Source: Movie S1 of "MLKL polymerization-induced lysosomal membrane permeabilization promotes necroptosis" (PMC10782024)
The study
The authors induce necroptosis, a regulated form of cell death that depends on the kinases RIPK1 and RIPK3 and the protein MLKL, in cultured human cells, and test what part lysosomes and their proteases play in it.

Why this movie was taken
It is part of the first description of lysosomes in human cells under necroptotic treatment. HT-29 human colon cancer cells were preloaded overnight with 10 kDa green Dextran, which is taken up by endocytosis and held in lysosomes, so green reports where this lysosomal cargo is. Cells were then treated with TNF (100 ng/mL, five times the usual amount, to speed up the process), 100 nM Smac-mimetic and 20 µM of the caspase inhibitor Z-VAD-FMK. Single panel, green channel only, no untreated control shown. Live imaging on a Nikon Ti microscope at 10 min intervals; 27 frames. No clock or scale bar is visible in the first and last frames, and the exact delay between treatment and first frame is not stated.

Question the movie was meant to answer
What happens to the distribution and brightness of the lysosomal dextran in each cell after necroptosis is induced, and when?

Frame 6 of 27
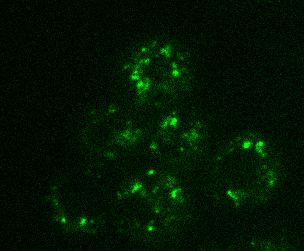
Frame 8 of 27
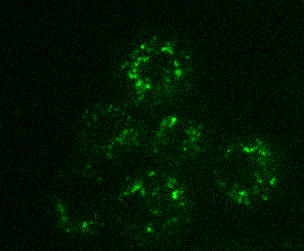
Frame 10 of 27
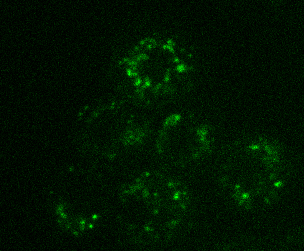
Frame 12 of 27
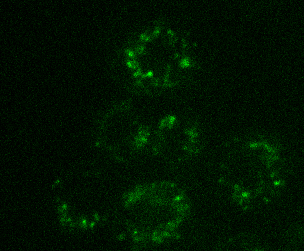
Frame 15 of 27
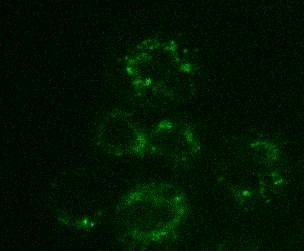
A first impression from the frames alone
Fluorescence lost before dispersal comes back as the puncta dissolve. Seen: the cell dims through frame 10, then brightens in frames 11-13 while its puncta give way to haze. The earlier notes estimate a fall of more than half and a recovery to about four fifths of the start. Established: preloaded dextran can hardly be replenished this fast, and fluorescein-type dextrans are dimmed by acidity and crowding. Inference: much of the early dimming was not cargo loss. The dye may have been quenched or acidified and then dequenched on alkalinisation or release, or the lysosomes left and re-entered focus. If real, a brightness rise could mark the moment of lysosomal failure in single cells.

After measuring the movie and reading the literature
Dying cell re-brightens as lysosomal dye spreads
One of six dying cells dims by nearly half and then brightens for good within 20-30 minutes as its dye-filled lysosomes turn to haze, but it shifts position at that moment, only one slice was filmed and other cells do not follow suit, so the cause is untested.

HT-29 cells held green dextran in their lysosomes; during necroptosis the spots give way to haze. Does one cell, having dimmed, brighten as this happens, and does that mean the dye changed rather than left?

The tests that would decide cause, whole-volume signal, a pH-insensitive partner dye and an untreated cell, do not exist for this movie. The lasting rebound occurs in 1 of 6 cells measured.

Seen. The lower cell falls from 34.2 to 18.95 by frame 10, reaches 27.1 by frame 13 (about 80% of the start) and 94% by frame 22. It holds with a tracked region, and 0 of 5 neighbours rise comparably then, so no lamp or splice fault made it. Spots blur into haze over these frames, though most spot loss came earlier, and the haze gain exceeds what spots in the slice could supply.

Seen, pointing to a slice effect. The cell jumps 5.3 pixels at frames 11-12 and its pattern correlation drops to 0.34. Followed in the cell's frame, the lower half gains 91% and the upper 23%. Two neighbours swing up 47% and 34% at frames 2-5 and fall back. The top cell turns to haze at frames 16-18 while dimming. Fig. 1a shows more lysosomes than any movie frame (by eye).

Seen, against that reading. The central void did not grow, as a slice nearer mid-cell would require. The first step, +18%, precedes the jump and lifts both halves. The level then persists while four of five neighbours fade. One of the two swinging neighbours also lost granularity, so it may be a partial repeat.

Inferred. I give a slice or shape effect, including dye spreading in from above and below, about 50%, and dye brightening as the main cause about 38%. The Methods' D1821 is, from memory, a fluorescein dextran, dim in acid, which makes the second plausible. Early acid quenching has no direct support. The reader's caution that dimming need not be cargo loss stands; a brightness rise as a marker of lysosomal failure does not, given the top cell.

The paper reports the spread, not the brightness course. S2 and S3 carry no dextran. The nearest opened work by mechanism, on Candida phagosomes, already shows fluorescein reporting proton leaks before rupture, and paired dextrans are an established pH assay. What would be new is the rebound in necroptosis, in one cell. Low interest.

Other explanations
1. Brightening of fluorescein-dextran on alkalinisation or release, as the main cause (about 38%). For: Methods give D1821, which I recall as 10 kDa anionic fluorescein dextran (its 70 kDa relative D-1823 is listed so in PMC9989825); fluorescein dimmed by acid is established; step before the jump, in both halves; sustained level; haze gain exceeds puncta in the slice; midL partly alike. Against: top cell 0 of 1 brightens on visible dispersal; across 6 cells, changes in spot SD and total are positively correlated (r 0.39 to 0.83), not opposed, though part of that follows from spots contributing to the total; most puncta loss (f1-10) goes with dimming; modest 1.4-fold size; unequal halves.
2. Early dimming by acidification or quenching (about 5%): no direct evidence; bleaching and lysosomes leaving the slice suffice.
3. Cell-death autofluorescence (about 4%): no unlabelled control.
4. New uptake (under 2%).
5. Whole-field focus, gain or splice fault as sole cause: 0 of 5 neighbours rise comparably at f10-13. Field sharpness does dip at f8-9 (6.3 to 5.4) and f11-12 (5.7 to 5.0), so a small focus change at the second step is not excluded.

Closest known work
Source PMC10782024 (opened): same movie, dispersal reported, no brightness course. Nearest by mechanism, PMC6134096 (opened): FITC ratio imaging and sulforhodamine show transient proton leaks before irreversible phagosome rupture and dye loss; same principle of a fluorescein readout changing at membrane failure, but Candida phagosomes and ratiometric. PMC9989825 (opened): FITC/TMR dextran pair shows a lysosomal pH rise, stated to precede LMP; drug-treated HeLa, not necroptosis. PMC11698090 (opened): pH probe for LLOMe damage, discusses size-graded dextran leakage. PMC8863609: opened, no dextran match. Left as new, if real: a single-cell dextran rebound during necroptosis, seen in 1 of 6 cells. No match in 8 searches, which see titles and abstracts only.

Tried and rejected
Global gain or lamp change, repeated frames, pixel noise, ROI clipping and saturation do not explain the rise. Rejected from my own first draft: (i) that the central void shows a shift to mid-cell (void area did not grow); (ii) that the upper half is nearly flat (only with image-fixed halves; +23% in the cell's frame); (iii) that midL rose without dispersal (granularity fell 40%). Outline edges by threshold failed as a test because the profile touched the search limits. Nuclear entry of haze (nuclear ROI 13.7 to 18.6 at f12) is confounded by out-of-focus light. S2 LysoTracker falls from about 43 to 3 and flickers to 8, but that dye re-partitions with pH, so no test. The frame of the Fig. 1a middle panel could not be fixed.

